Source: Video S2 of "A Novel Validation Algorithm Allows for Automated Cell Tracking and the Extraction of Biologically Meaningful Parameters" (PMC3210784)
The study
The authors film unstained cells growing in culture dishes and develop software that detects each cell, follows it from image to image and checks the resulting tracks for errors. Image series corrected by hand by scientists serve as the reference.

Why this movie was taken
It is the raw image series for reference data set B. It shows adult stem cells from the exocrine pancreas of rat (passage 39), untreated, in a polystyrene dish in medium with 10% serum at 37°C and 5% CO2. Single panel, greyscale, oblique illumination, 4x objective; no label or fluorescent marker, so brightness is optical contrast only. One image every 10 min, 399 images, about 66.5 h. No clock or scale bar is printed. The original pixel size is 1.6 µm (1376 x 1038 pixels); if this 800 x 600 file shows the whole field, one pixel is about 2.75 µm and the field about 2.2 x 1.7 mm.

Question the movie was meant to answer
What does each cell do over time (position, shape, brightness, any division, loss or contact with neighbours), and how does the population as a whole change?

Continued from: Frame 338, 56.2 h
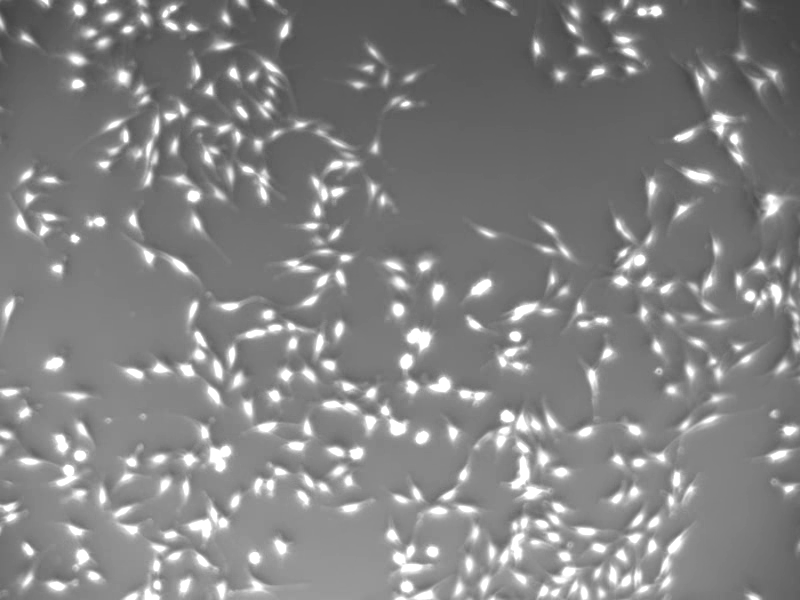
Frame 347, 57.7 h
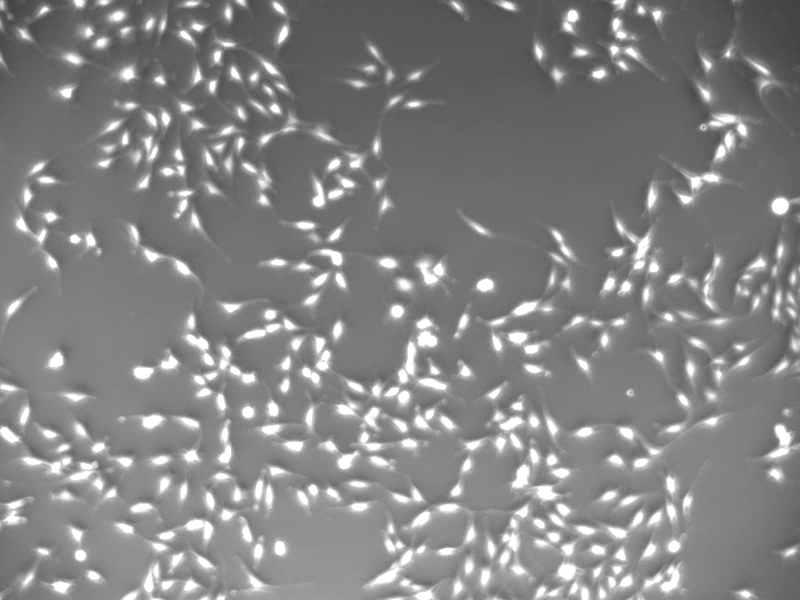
The wave of mitosis in the central columns completes, and its daughters quickly regain grip. The spheres along the columns' lower end become lobed clusters by 56.7 h, clear small cells by about 57.0 h and short spindles by 57.7 h, confirming that rounding was mitotic. At the columns' upper right, a later cell is a sphere at 56.7 h, knobbly at 57.2 h and a little cluster putting out processes by 57.7 h. Its neighbour to the left has looked round since about 54.8 h, but in phase contrast of the same field it is dark rather than bright-ringed. It is therefore attached and flattened with a thick centre, probably in interphase, and is not held in mitosis.

Right of centre, a spindle frees its long tail between 56.7 and 57.3 h and shortens, probably as rear adhesions fail under actomyosin tension. Near the right margin, a large spread cell draws in from about 57.0 h to an unusually big sphere by 57.5 h. It is probably entering mitosis, and its size hints at extra DNA content, though detachment cannot be excluded.

The population is roughly 440, without clear loss; the isolated left-hand cell stays a single body, becoming lobed, and the upper gap persists.

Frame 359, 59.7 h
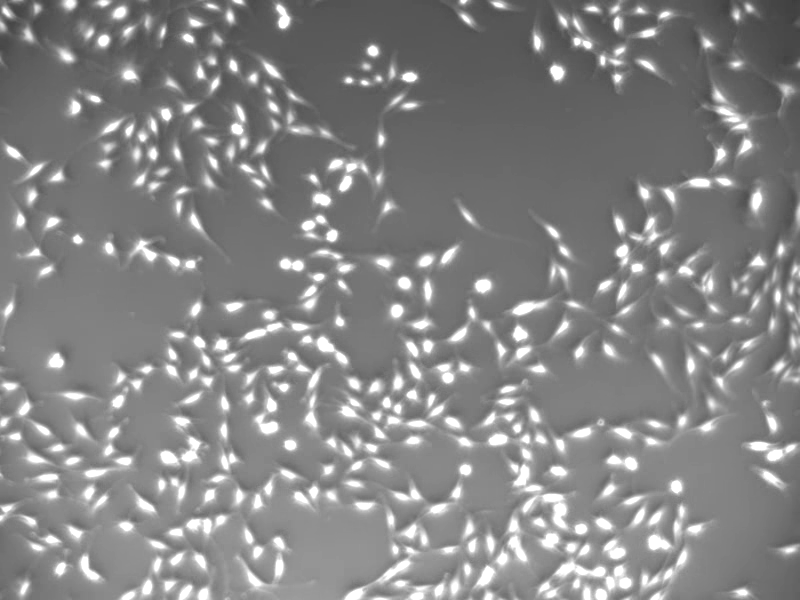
Mitosis now reaches peripheral groups, again with neighbours closely in phase. At the fan beside the upper gap, several spindles withdraw their processes and are spheres by 59.0 h. By 59.7 h some have become a row of small cells while others are still round, so kin here probably differ by less than an hour. Below the fan, a compact group rounds and splits from about 58.3 h into a chain of still-rounded bodies. Farther left, an isolated spindle balls up by 58.7 h, lengthens and is two small cells by 59.7 h.

The unusually big sphere near the right margin is a doublet by 57.8 h and separates by 58.3 h; its daughters respread as large, thin cells. That confirms mitosis rather than detachment; extra DNA content remains a guess.

Three round cells around the central columns do not divide over these two hours. In phase contrast of the same field, two of them are dark discs with spread margins, so they are flattened, attached and probably in interphase, not arrested in mitosis. They belong to the columns, whose founder failed cytokinesis early in the film, so stalled cycling of polyploid cells is one possible reason. The third, farther right, is phase-bright and thick; delay or loosened attachment remains possible for it. Several lower-right cells are newly round, probably entering mitosis. The population is roughly 480, with no clear loss; the isolated left-hand cell stays a single lobed body and the upper gap persists.

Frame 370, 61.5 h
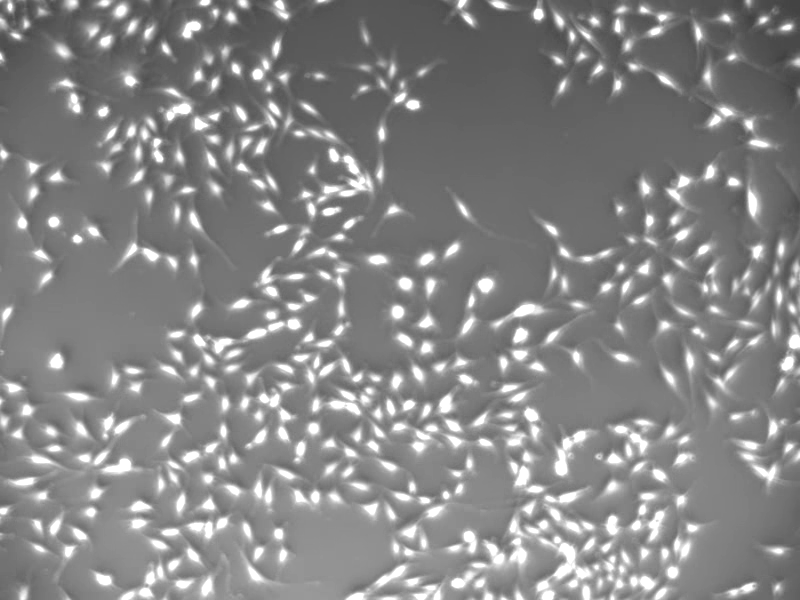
The wave of division beside the upper gap finishes, and the daughters quickly regain grip. The rounded chain below the fan is a stack of doublets by 60.3 h, spindle-shaped daughters by 60.7 h, and an aligned fan by 61.5 h. The small cells above it send processes outward like a star, probably as new integrin adhesions let actin-driven protrusions hold the open plastic.

Below the central columns, neighbours round at 60.0–60.3 h, form a knobbly cluster by 60.7 h and are short spindles by 61.5 h, so mitosis and respreading take little over an hour even in the crowd. At lower right, a chain of spindles contracts, rounds and becomes an arc of small cells, leaving open plastic where its right end had stretched.

The three round cells around the central columns still do not divide. In phase contrast of the same field all three are now dark in the middle, the right-hand one having lost its brightness since 59.7 h. It has probably flattened without dividing, so none of them is held in mitosis. The isolated left-hand cell stays compact and lobed. The population is roughly 520–540, crowding making this approximate, with no clear loss.

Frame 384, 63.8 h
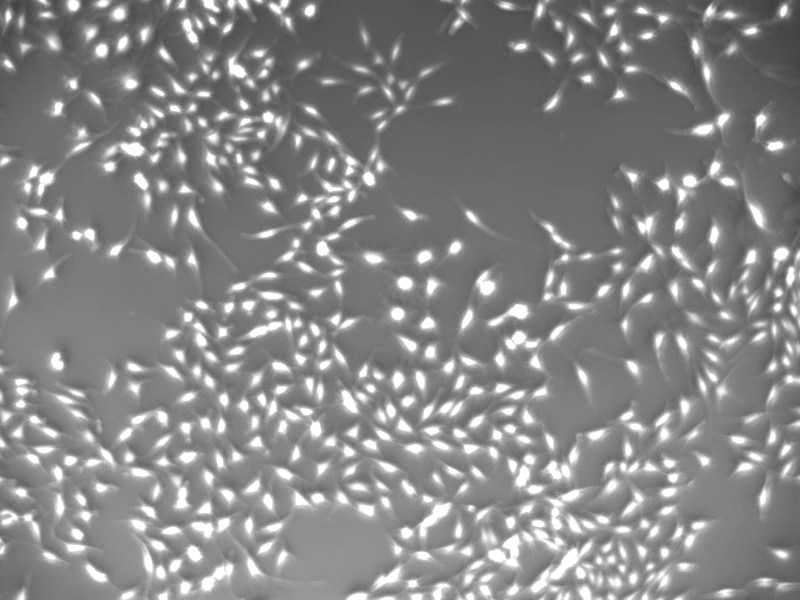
Division now reaches cells at the rim of the open plastic, and the daughters keep their place in the network. On the branch beneath the upper gap, the tip spindle is round by 62.0 h, two bodies by 63.0 h and paired spindles by 63.5 h, so tip position does not block the cycle. In the right-hand group, one cell rounds at 61.8 h and is two by 62.7 h; another rounds at 63.0 h and becomes slim daughters by 63.8 h. Cells in the star also round and respread, adding spindles at its edge.

Right of the central columns, a long, thick spindle draws into a bulky body by 63.8 h without dividing. A cell touching its right end does round at 62.7 h and split. Just below, the lower of two round cells is in mitosis at 62.7 h, and its small daughters end up on either side of the upper one. That upper cell is a flattened, phase-dark disc in the phase-contrast view of the same field, and it does not divide.

The three round central cells still do not divide. The isolated left-hand cell deepens its notch into two lobes without first rounding up, so this is probably slow reshaping of a two-nucleus cell and not a new mitosis. The population is roughly 600, very approximate, without clear loss; the large gaps persist.

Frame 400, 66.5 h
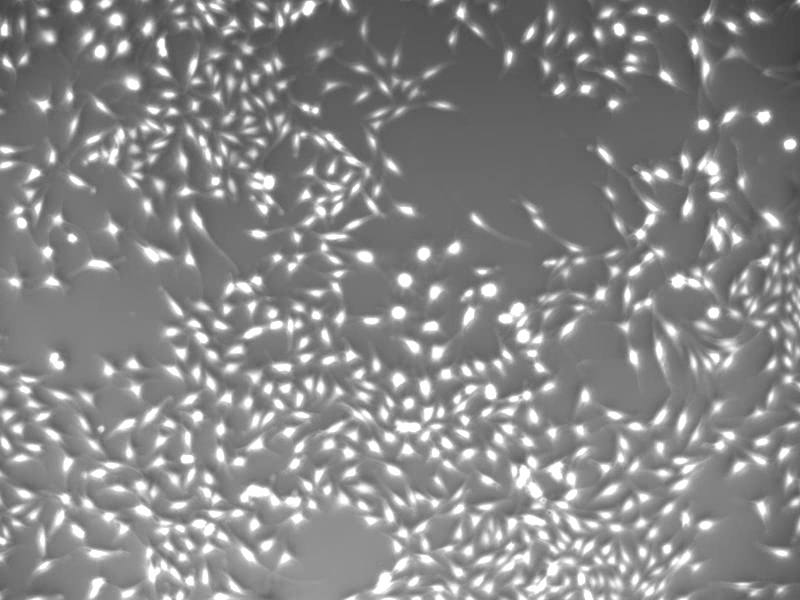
The culture is still dividing fast at the end of the film. At the upper edge of the right-hand group, neighbours round and bunch at 64.3–64.7 h, are lobed at 65.2 h and are an arc of short spindles by 65.7 h, so relatives again divide and regrip within about 1.5 h. Farther down, a cell is a sphere at 65.7 h, stretches at 66.0 h and is two by 66.5 h. The bright lower-right clumps open into spindles. Three cells near the upper right margin are newly round, probably entering mitosis.

Right of the central columns, the two bulky bodies still do not divide, though smaller cells around them have. The three round central cells are flattened, phase-dark discs with spread margins in the phase-contrast view of the same field, so they are attached and probably out of cycle or slow, not stuck in mitosis. The isolated left-hand cell is two joined lobes, each with its own dark centre in phase contrast; two nuclei or two abutting daughters both fit.

Roughly 700 cells now stand where just under 50 began, an average doubling near 17–18 h, ignoring edge traffic. Open plastic persists because proliferation outpaces dispersal.

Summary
These adherent pancreatic stem cells cycle between two states. Spread spindles grip and crawl; for division they withdraw their processes, round up, split and readhere, often within about 1.5 h. From 0 to 8.5 h most initially round cells flattened, so they were probably still attaching, and numbers hardly rose. Divisions were steady by 16.8 h and surged by 25.2 h. By my counts, just under 50 cells became about 140 at 33.5 h, 270 at 48.7 h, 440 at 57.7 h and 700 at 66.5 h. Overall doubling took 17–18 h, but 14–15 h after 33.5 h, so crowding had not visibly slowed growth. Neighbours, often kin, divided together, as in the central foursome (45.3–47.0 h) and central columns (55.2–57.7 h). Not every division finished: a central cell (5.5–6.2 h) and an isolated left-hand cell (42.8–47.0 h) pinched in two and then closed up again. Daughters spread locally, building chains and fans that merged into a network by 57.7 h. Migration lagged behind proliferation, so open plastic remained at 66.5 h.

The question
The movie answers this partly. The population result is clear: sparse cells at 0.0 h become clusters at 33.5 h and a crowded, uneven network at 66.5 h, although late counts are approximate and edge traffic is not separated out. Individual fates are clear where cells are isolated, such as the split left of centre (5.7–6.2 h) or the large right-margin cell (57.5–58.3 h). In clumps, identities and parentage are uncertain. Brightness follows cell thickness, so it marks rounding but cannot alone separate mitosis from a flattened cell with a thick centre; the phase-contrast series of the same field can. One cell was probably lost: the upper-right cell that rounded at 3.5 h shrank without dividing and merged with a neighbour's body at 35.8 h, probably a dead cell being engulfed.

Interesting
1. Neighbouring relatives divide in step, with cycles of 9–12 h in central groups. The authors' lineage tree for one founder shows the same: it divides at 13.5 h, its two daughters at 27.5–28.5 h, and later generations at about 36 h, 45–47 h and 54.5–59 h. Inherited cell size and cycle speed could cause this, as in other cell lines [PMC7018508], though shared local conditions could too. Synchrony and cycle length are both well supported. Full lineage trees with a FUCCI reporter, comparing sisters with unrelated neighbours, would test the cause.

2. Cytokinesis fails without any treatment. The central cell became one large spindle, divided in two about 17 h later, and its descendants formed the foursome and columns. Some of those descendants kept dividing every 10–12 h, while at least two became flat discs that had not divided by 66.5 h. Furrow regression is well supported; a doubled genome and its role in stopping some descendants are guesses, although most tetraploid cultured cells are reported to arrest through p53 [PMC4505553]. A DNA stain, a centrosome marker and p53 or p21 staining would test this.

3. Two isolated left-hand cells never clearly divided while their neighbours multiplied. The larger tried at 42–43 h, failed, and ended as two joined lobes. The smaller spread, then shrank from about 25 h to a compact body that stayed in place, perhaps quiescent, senescent or dying. My confidence is moderate that neither divided and low about why. EdU, a senescence assay, a death dye and DNA staining, plus replating at different densities to test neighbour effects, would help.

